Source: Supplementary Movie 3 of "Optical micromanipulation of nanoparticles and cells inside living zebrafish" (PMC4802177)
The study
The authors inject particles or bacteria into the blood of living, anaesthetised zebrafish larvae and apply optical tweezers (a focused 1,064 nm laser) to these and to the fish's own cells, to study their interactions inside the animal.

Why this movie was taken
It is a test of the tweezers on a single injected latex (polystyrene) particle adhered to the endothelium lining the caudal vein of a larva injected at 2 days old. Single-panel greyscale transmitted-light view, with no fluorescent marker shown. Blood flows in the vein (about 200 µm/s is quoted for unslowed flow). Trapping laser setting about 500 mW. The trap can be steered relative to the fish, or the whole stage can be moved. Particle size (most experiments used 840 nm or 1 µm) and fish line are not stated for this movie. The view is rotated relative to the paper's still images. The first and last frames show no clock, scale bar or labels; frame interval and playback speed are not stated.

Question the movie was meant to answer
How does a particle adhered to the vessel wall behave when the optical trap is applied to it in the presence of blood flow?

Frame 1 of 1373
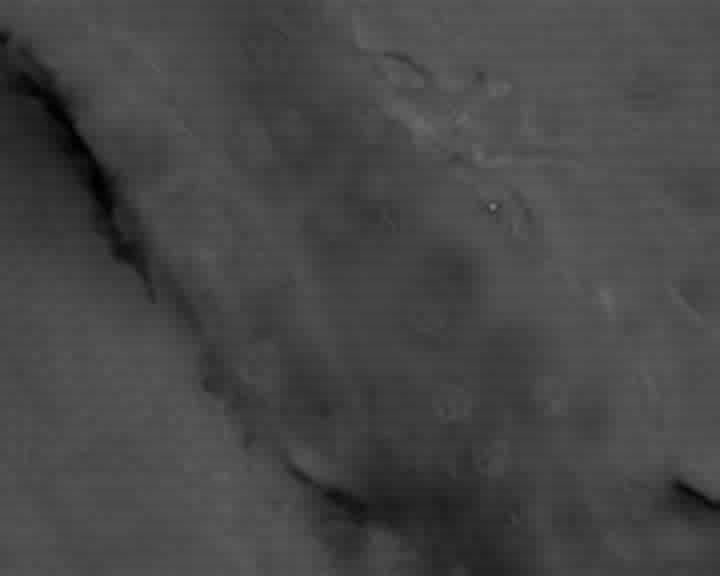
The caudal vein, which returns blood from the tail toward the heart, occupies the muscle-side part of the diagonal band of this larval tail, with a strip of tissue between it and the pigmented border. A thin endothelium lines it, and blood cells travel in the plasma. Unlabelled cells show only by how they refract or absorb light, so the faint rounded outlines in the lumen are probably erythrocytes. The dark streaks along the tissue borders are probably melanophore pigment.

In zebrafish, endothelial cells of this vein are known scavengers that bind and take up circulating nanoparticles, partly through the receptor stabilin-2 (PMC9665412). Polystyrene also adsorbs plasma proteins, which can promote or hinder sticking. A compact refractile dot beside the vessel margin, much smaller than the blood cells, is the best candidate for the injected particle, though one frame cannot prove that it is attached.

The experiment sets wall adhesion against two forces. For a 1 µm bead, drag at 200 µm/s would be about 2 pN, and probably less in the slower flow near the wall; a trap can usually pull harder. The particle might stay anchored, slide, stretch a membrane tether or detach.

For now the vessel appears intact and contains blood cells, and nothing shows the particle displaced. A still frame cannot reveal flow or whether the trap is acting.

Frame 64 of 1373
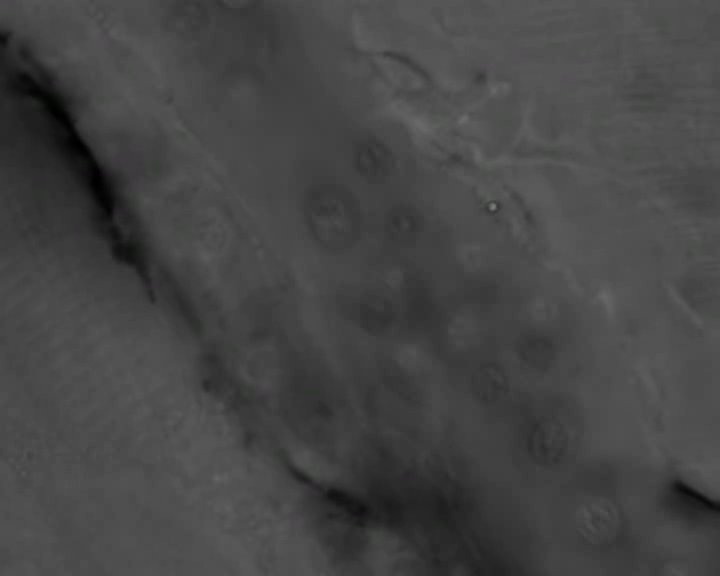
Blood is flowing through the vein while the particle stays put. Erythrocytes stream past the particle toward the branched structures beside the vein, advancing about 33 pixels, nearly the width of one mottled circle, per movie frame. Because the caudal vein drains toward the heart, this is probably headward, and drag on the particle should point the same way. Most cells show rounded, mottled interiors, consistent with nucleated larval erythrocytes, and they look sharper than at the start mainly because the first frame was heavily compressed.

The refractile dot keeps its place against the neighbouring wall, even with a blood cell passing close by. This strengthens its identification as the adhered particle: endothelial binding probably resists drag in the slower near-wall flow. A stationary trap could also hold it, and nothing shows whether the laser is on.

The lumen is bounded on the pigment side by a thin line of tissue. Rounded cells in the strip beyond it stay fixed, so they are resident tissue cells, possibly caudal haematopoietic tissue. Faint striations beyond the particle's side of the vein suggest skeletal muscle.

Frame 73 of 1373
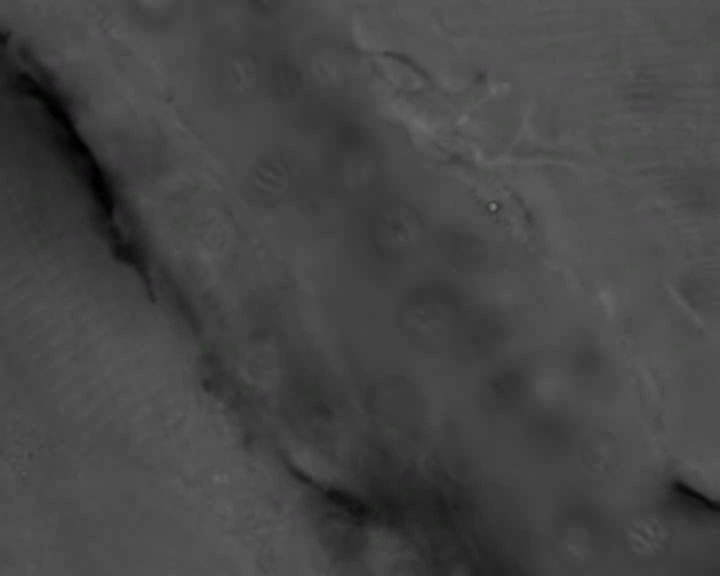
Blood keeps perfusing the vein, and the particle stays held at its edge. Erythrocytes advance so far between moments that few can be followed for long, but their direction and pace look the same as before, past the particle toward the branched structures and probably headward. Some cells show crisp internal texture while others are only blurred shadows, meaning that they travel at several depths across the lumen rather than in single file. No blood cell lodges beside the particle, and no visible clump builds up around it.

The particle keeps the same position relative to the endothelial border, and the surrounding tissue does not shift either. The fish has therefore not been visibly moved relative to the camera, and there is no sign of sliding or detachment. Blood drag is probably balanced by adhesion, helped by the particle's small size and the slow plasma layer at the wall. A stationary trap could still be contributing, so this steadiness does not yet measure the bond.

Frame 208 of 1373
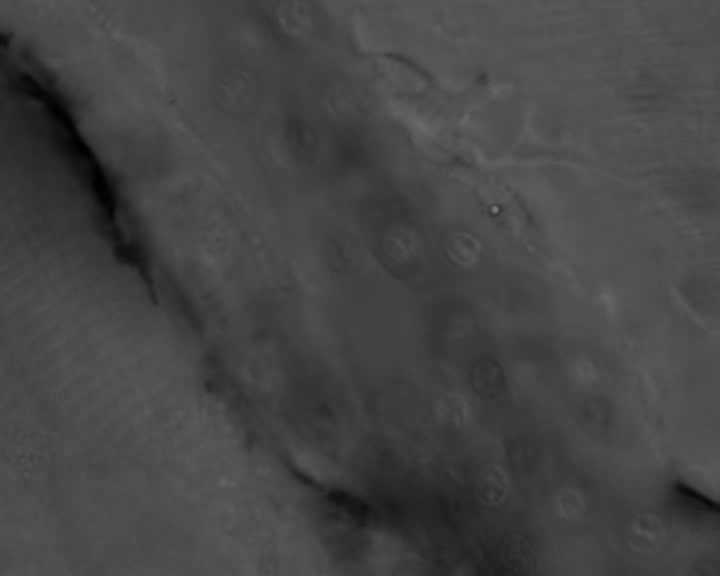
The endothelium still holds the particle while erythrocytes stream past it. Cells come close on the lumen side and are then gone, leaving the particle in place and no blood cell stuck beside it. It shifts by only about a tenth of its diameter relative to the wall by the end of the interval, apart from one brief twitch toward the lumen of about a quarter of its diameter. This is too little to show that the bond is yielding, and no sustained pull along or away from the wall is visible, so the trap's contribution remains unknown.

Around frames 88 to 94 several erythrocytes show a long dark oval body lying along the vessel, each with a crisp mottled circle inside. Their sharp interiors mean that they are not smeared by a surge, and cells advance at about the usual pace. They are probably flattened, oval erythrocytes seen at an angle. Larval erythrocytes are nucleated, so the mottled circles seen throughout the lumen are probably nuclei, with fainter cytoplasm reaching further than they suggest.

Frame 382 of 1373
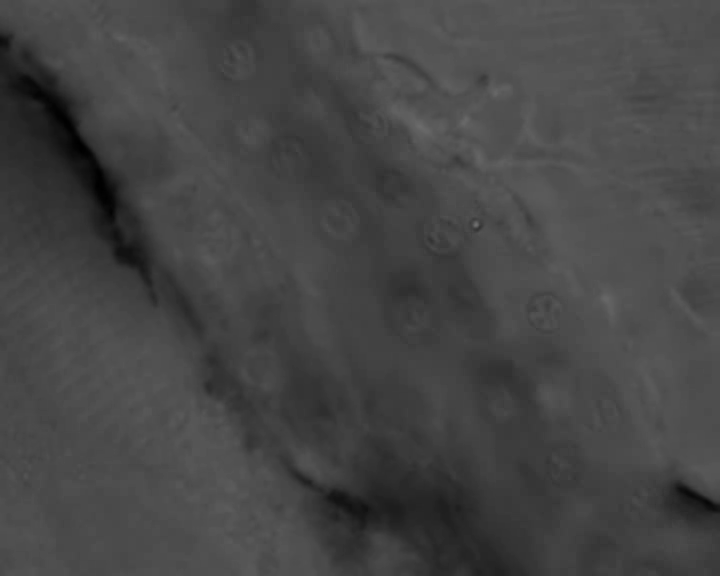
The particle yields in two steps: first a small shift upstream, then a steady pull off the endothelium toward the lumen. Near frame 220 it moves abruptly about half its own diameter against the blood flow, stays displaced for roughly 100 frames, with a peak near frame 271 of just under one diameter, and slips back to its starting place near frame 330. From frame 346 it is drawn inward by nearly two particle diameters while the wall, pigment and muscle hold almost still, so the trap was steered rather than the fish moved.

Headward drag cannot push the particle upstream or straight across the vein, and blood keeps flowing at the same pace during the first shift. The optical trap is therefore the likeliest source of both, although its focus is not visible. The particle's centre brightens during the upstream shift and fades during the inward pull, probably from changes in depth.

The return after the first shift suggests a compliant attachment that springs or is pushed back when the trap loses its grip, unless the trap carried it back. Flow does not carry the particle away during the pull, so the trap, a remaining attachment, or both must restrain it. Endothelial membrane can be drawn into thin tethers under piconewton-scale pulls, but none is visible here.

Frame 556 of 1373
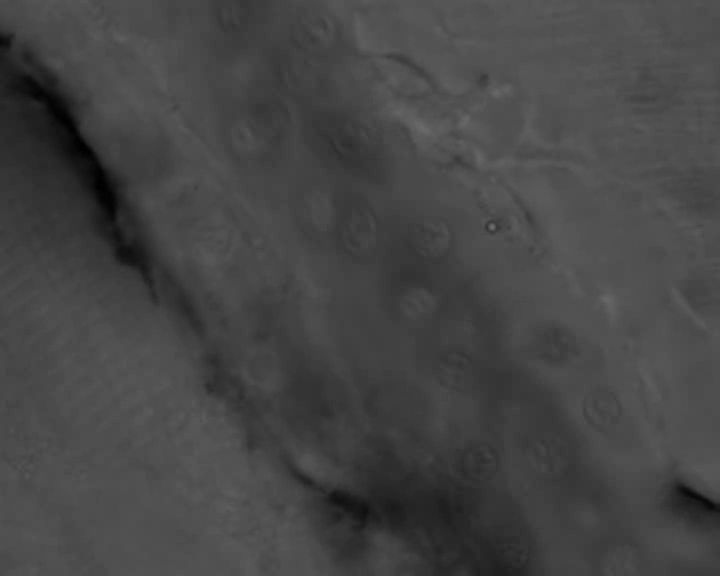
The particle is hauled along the vein in both directions and then snaps back to the endothelium. It first travels downstream about two particle diameters past its original site, reached near frame 436. It is then drawn steadily upstream, against the stream of erythrocytes, until about frame 511, when it lies nearly six diameters upstream of the site and more than two into the lumen. The wall and muscle hold almost still.

Drag pushes only downstream, so the long upstream leg makes the steered trap the likeliest driver. Its pace is about 1.5 pixels per frame. Between frames 511 and 514 the particle then jumps about 69 pixels, some five diameters, downstream and back toward the wall, at least fifteen times faster than the haul. The trap has probably lost it here, with drag and perhaps elastic recoil carrying it back.

A free particle would have been washed onward. This one stops near the wall, about one diameter further into the lumen and somewhat under one diameter upstream of where it began, then wavers along the vein and in apparent depth for some 40 frames before it steadies. A membrane tether stretched by the haul would explain both the return and the arrest, but no tether is visible. Quick re-adhesion, or a fast move of the trap, also remains possible.

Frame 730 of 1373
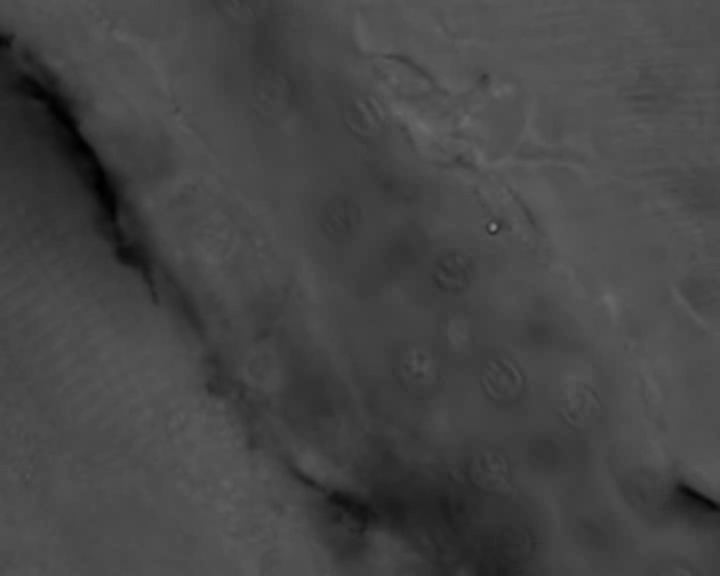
The endothelial margin holds the particle again for most of this interval, at the place where it came to rest after the haul. Erythrocytes keep streaming past, and some come close on the lumen side, yet they neither sweep the particle away nor stick to it. Either the earlier pull left the attachment intact or the particle re-adhered on return. A parked trap could also be holding it.

The particle makes two brief excursions, one of a moment toward the lumen near frame 664 and one lasting about 12 frames near frame 691. Each is about half its own diameter, and the second is directed both upstream and into the lumen before the particle falls back, while wall and pigment stay still. Headward drag would push the other way, so a renewed trap tug on a compliant attachment is the likeliest cause, although a collision out of view cannot be ruled out. Its centre brightens gradually over the interval, so it has probably changed depth slightly. The excursions are much smaller than the earlier hauling, and neither a tether nor detachment is visible.

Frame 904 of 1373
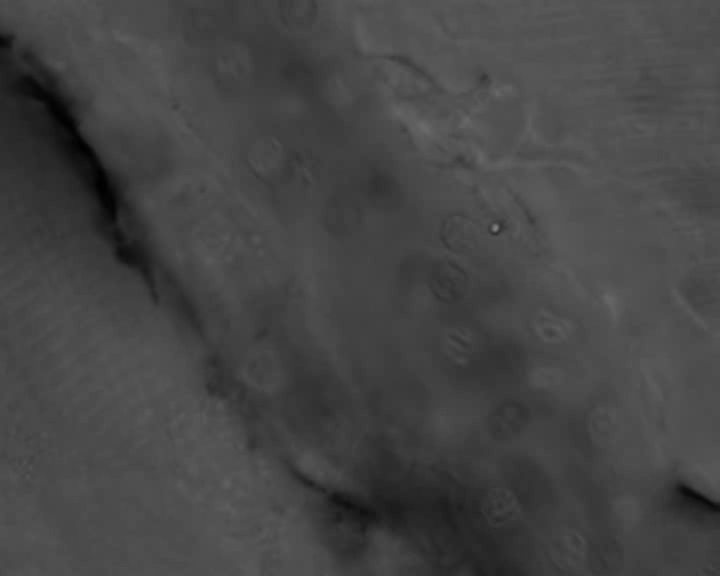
The endothelial margin keeps the particle through this interval, but the particle is tugged again. Near frame 790 it shifts abruptly upstream by about 40 per cent of its diameter, stays there for some 20 frames while erythrocytes keep flowing past at their usual pace, then falls back, leaving at most a tenth of a diameter of displacement. A shorter shift of similar size follows near frame 830. The wall and pigment do not share these steps, and drag pushes the other way, so weak trap tugs on a compliant attachment probably explain them, although the laser state is not shown.

Both excursions are reversed, which fits an attachment that gives a little and pulls the particle back, or the trap setting it back in place. The bright centre persists, so the slight depth change suggested earlier lasted. The particle is not free to wash away: the original attachment survived, it re-adhered, or a parked trap is holding it.

Erythrocytes keep turning over in the lumen and pass close on the lumen side, including one beside the particle now. At one moment two dark, spindle-shaped cells lie along the vessel while neighbours look round and crisp, so they are probably flattened erythrocytes turned edge-on.

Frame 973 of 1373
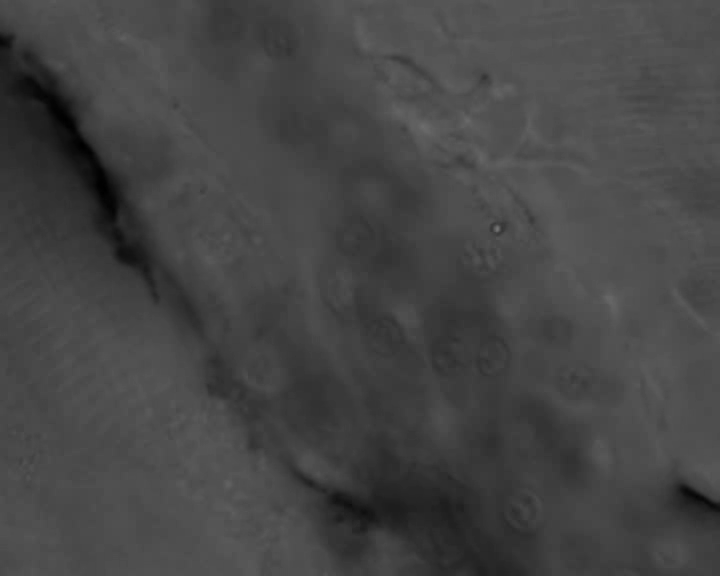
The endothelial site still holds the particle, and no new haul begins. Its position changes by only a small fraction of its diameter, late in the interval, while wall and pigment stay still. Its bright centre now looks slightly dimmer inside a darker rim, which could be a small change in depth but is too slight to count as a response to the trap.

Erythrocytes keep turning over. The cell that lay beside the particle has gone, others come within about a cell width, and one lies there now, yet none visibly dislodges the particle or stays attached to it. The number of crisp cells falls and then rises, probably because cells travel in uneven clusters and at different depths, so drag and near-collisions at the wall are likely to be intermittent.

Continued holding fits a surviving or re-formed adhesion, but a parked trap would look the same. The hold therefore gives no new measure of bond strength.

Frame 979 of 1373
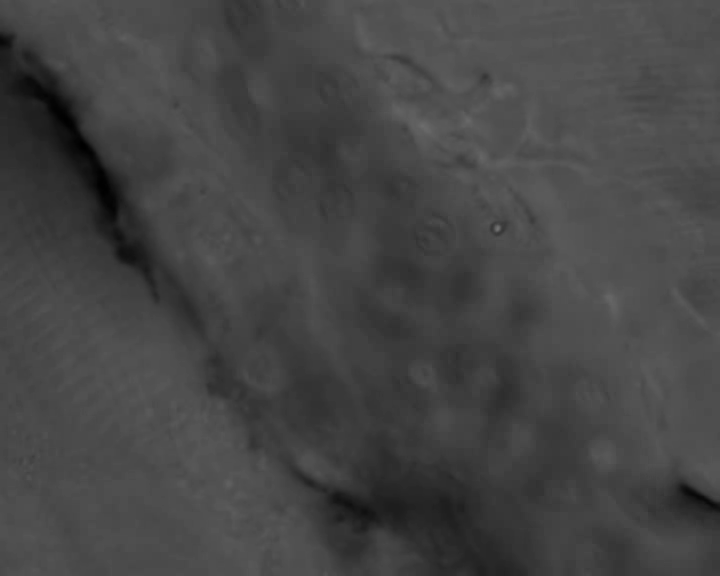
Individual erythrocytes can be followed here because these moments are close together. Several nuclei keep their texture and spacing long enough to be matched: the mottled one beside the particle, a neighbouring pair and a ringed one nearer the wall all travel past the particle toward the branched structures beside the vein. They cover nearly one nuclear width per movie frame, the same direction and about the same pace as at the start, so this is still probably headward flow.

Drag on the particle should therefore point that way too, yet the endothelial site holds it without a measurable shift, even as the ringed nucleus passes within about one or two nuclear widths on the lumen side. Either adhesion or a parked trap resists this steady push, which is probably weaker at the wall than the midstream speed suggests. No trap pull is visible here.

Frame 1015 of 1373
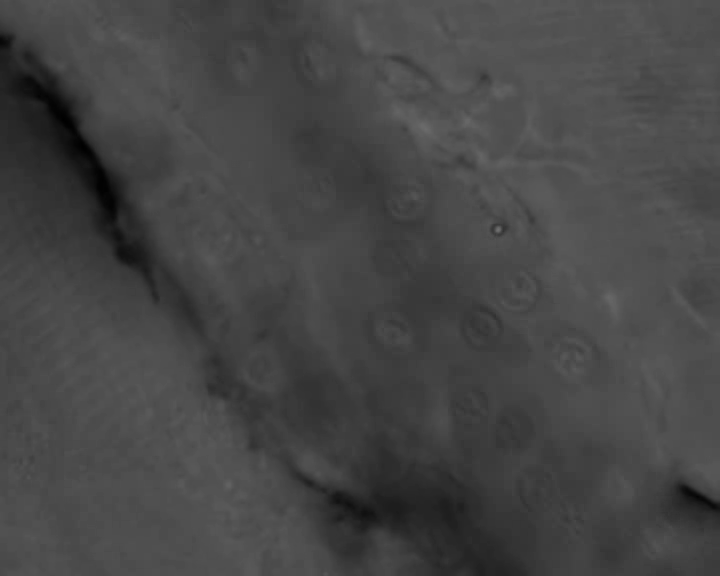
The endothelial site keeps holding the particle as erythrocytes pass. One comes close enough on the lumen side that its nucleus lies about one nuclear width from the particle, then moves on without dislodging it. Near frame 988 the particle shifts upstream by about a quarter of its diameter for some 10 frames and then largely returns. The shift runs against headward drag, so a faint trap tug is possible, but it is too small to tell from a slight movement of the wall. The restraint, whether adhesion or a parked trap, is not visibly overcome.

The erythrocytes again reveal their structure. One briefly shows a darker oval body around a round, mottled centre, as expected for a flattened cell with a nucleus. Faint cytoplasm extends beyond each nucleus, so cells pass the particle closer than their crisp centres suggest. This cell's long axis lies across the vein, so flow does not keep every cell aligned with it.

Crisp cells become sparse and then numerous, consistent with uneven spacing and varied depth.

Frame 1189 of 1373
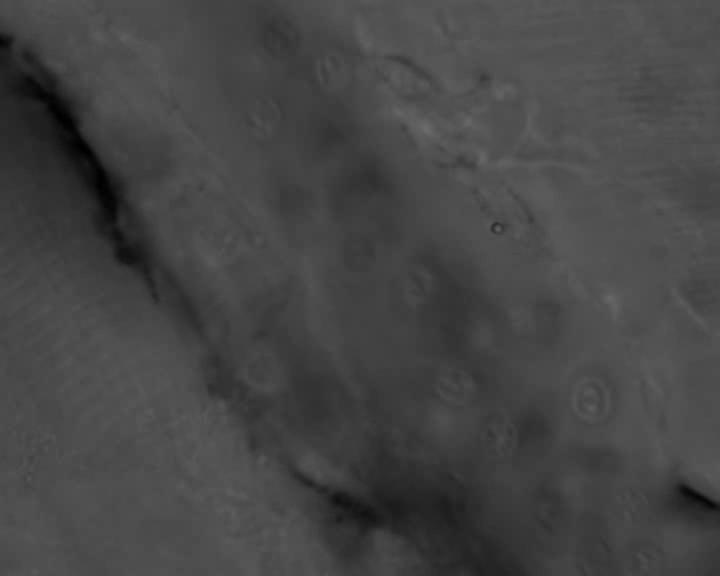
The endothelial site still holds the particle as blood perfuses the vein, and no sustained trap haul occurs. Twice, near frames 1060 and 1125, the particle shifts upstream by about a quarter of its diameter for roughly 5 to 12 frames and returns, resembling weak tugs on a compliant attachment; otherwise it stays in place, including when erythrocyte nuclei lie within about one or two nuclear widths on its lumen side. Its bright centre dims steadily inside the dark rim while tissue away from this part of the wall keeps its contrast. The particle or its patch of wall has therefore probably changed depth slowly, rather than the whole view losing focus. Surviving or re-formed adhesion is probably holding it against headward drag, but a parked trap remains possible.

The erythrocytes strengthen the nuclear reading of the mottled circles: at several moments, a broader dark body surrounds one. In one cell the body is a long oval lying along the vein, with its nucleus toward one end, while another dark, narrow profile is probably a flattened cell seen edge-on. Their varied orientations suggest that these cells tumble or roll as they travel, though no single cell can be followed turning.

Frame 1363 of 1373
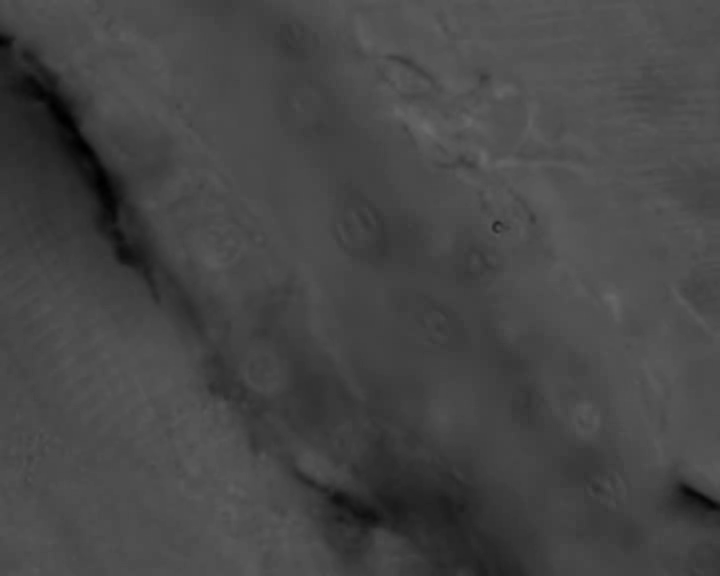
The endothelial site still holds the particle near the movie's end, even as erythrocytes pass about as close as at any time so far. A nucleus now lies about one nuclear width from it on the lumen side, with darker cytoplasm reaching closer still; nuclei are replaced at each moment, so these are successive cells in the stream rather than one cell caught there. The particle shifts by only a small fraction of its diameter and shows no trap haul.

Its image nevertheless keeps changing: the bright centre fades to a small dim spot and the surrounding rim darkens, while muscle and other distant tissue keep their contrast. The particle, perhaps together with its patch of wall, is therefore probably still moving slowly in depth. Slow settling, rotation of its attachment or the start of endothelial uptake could each do this, and the movie cannot choose among them.

The particle was movable earlier but is not lost to headward flow. A compliant bond, probably endothelial membrane, that survived or re-formed explains this best. No tether is seen, and a parked trap could still be holding it, so bond strength remains unmeasured.

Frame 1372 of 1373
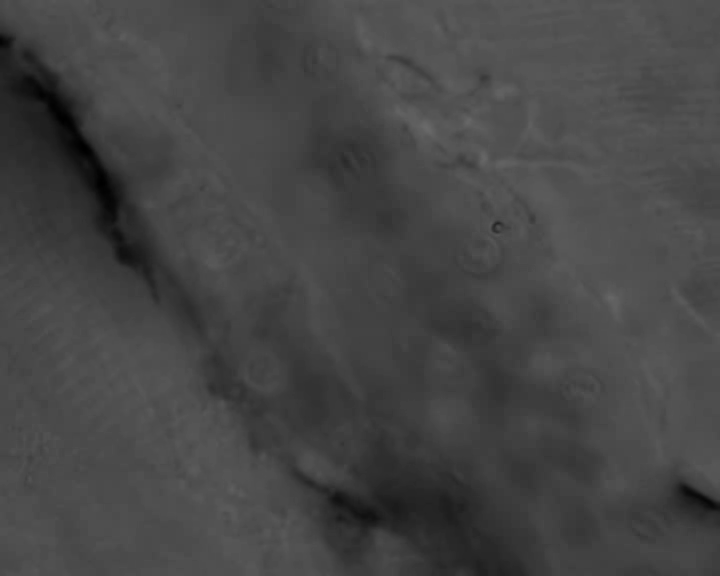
The endothelial site still holds the particle as the movie ends, with no final haul by the trap and no release into the headward stream. Its displacement is too small to measure. An erythrocyte nucleus with a crisp rim now lies so close on the lumen side that the gap is about one particle diameter or less, so that cell's faint cytoplasm probably overlaps the particle in this view. That the particle does not budge suggests the cell passes above or below it, or that the attachment resists a glancing push. The near passes in earlier notes are projected distances, so they do not prove contact.

Erythrocytes keep being replaced, and broad blurred shadows downstream of crisp nuclei show others at different depths.

The movie therefore ends with a particle that was movable under probable trap force but not lost to flow. A compliant membrane link remains the best guess. Uptake into an endothelial cell that lets it shift is also possible, and continued trapping cannot be excluded.

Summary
The endothelium of the caudal vein holds an injected particle while nucleated erythrocytes stream past it, probably headward, at nearly one nuclear width per frame throughout most of the movie. No clock is shown, so times are frame numbers. From frame 1 to about 217 the particle stays at the wall. From 220 to 328 it is displaced upstream by half to nearly one particle diameter, then returns. From 346 it is pulled nearly two diameters into the lumen by 382, carried about two diameters downstream by 436, and hauled steadily upstream until 511, nearly six diameters from its start, while surrounding tissue stays almost still. Drag cannot do this, so the steered trap is the likely driver. Between 511 and 514 the particle snaps back about five diameters to the vessel margin, wavers for some 40 frames, and is then held to the end with only small upstream excursions.

The particle does not return exactly to its original site. From frame 514 it rests about one diameter further into the lumen and somewhat upstream, together about half an erythrocyte nuclear width and more than the tissue drift explains. The attachment was therefore stretched, shifted or re-formed.

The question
The movie answers partly. An adhered particle can be pulled off the wall and hauled against the flow, apparently by the trap, yet when the pull ends it snaps back and stays instead of washing away. Frames 1–217 show firm holding, 220–330 a small reversible displacement, 346–511 the hauling, 511–514 the return and 514–1372 holding at the shifted site. Small tugs followed by return (frames 691, 790, 988) suggest that the holding is compliant. A membrane tether best fits the arrest near the wall.

The movie does not show when the laser is on, where its focus lies, or any tether. It therefore cannot separate a stretched tether from rapid re-adhesion or a fast move of the trap, and gives no bond strength.

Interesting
First, the return at frames 511–514 is at least fifteen times faster than the haul before it, and it ends near the wall although blood keeps flowing past. I am confident of the jump, less so of its cause: drag and recoil point the same way here. Releasing the particle downstream of its anchor, with labelled endothelial membrane, would separate them, because only recoil would bring it back upstream.

Second, from about frame 900 the particle's bright centre fades and its rim darkens while distant tissue keeps its contrast. It may be moving in depth with its patch of wall, or endothelial uptake may have begun. The change is certain, the cause is not. Imaging the particle in depth against labelled endothelium would test this.

Third, erythrocytes show varied orientations, with long dark bodies around crisp nuclei (frames 88–94 and 1015) and narrow profiles at other moments. They probably tumble in shear; confidence is moderate. High-speed tracking of sparsely labelled erythrocytes would show whether individual cells turn. A rounded cell between the vein and the pigmented border stays in place from frame 1 to 1372. It may be a haematopoietic, macrophage or stromal cell of the caudal haematopoietic tissue, which runx1 or mpeg1 reporter lines could help decide.

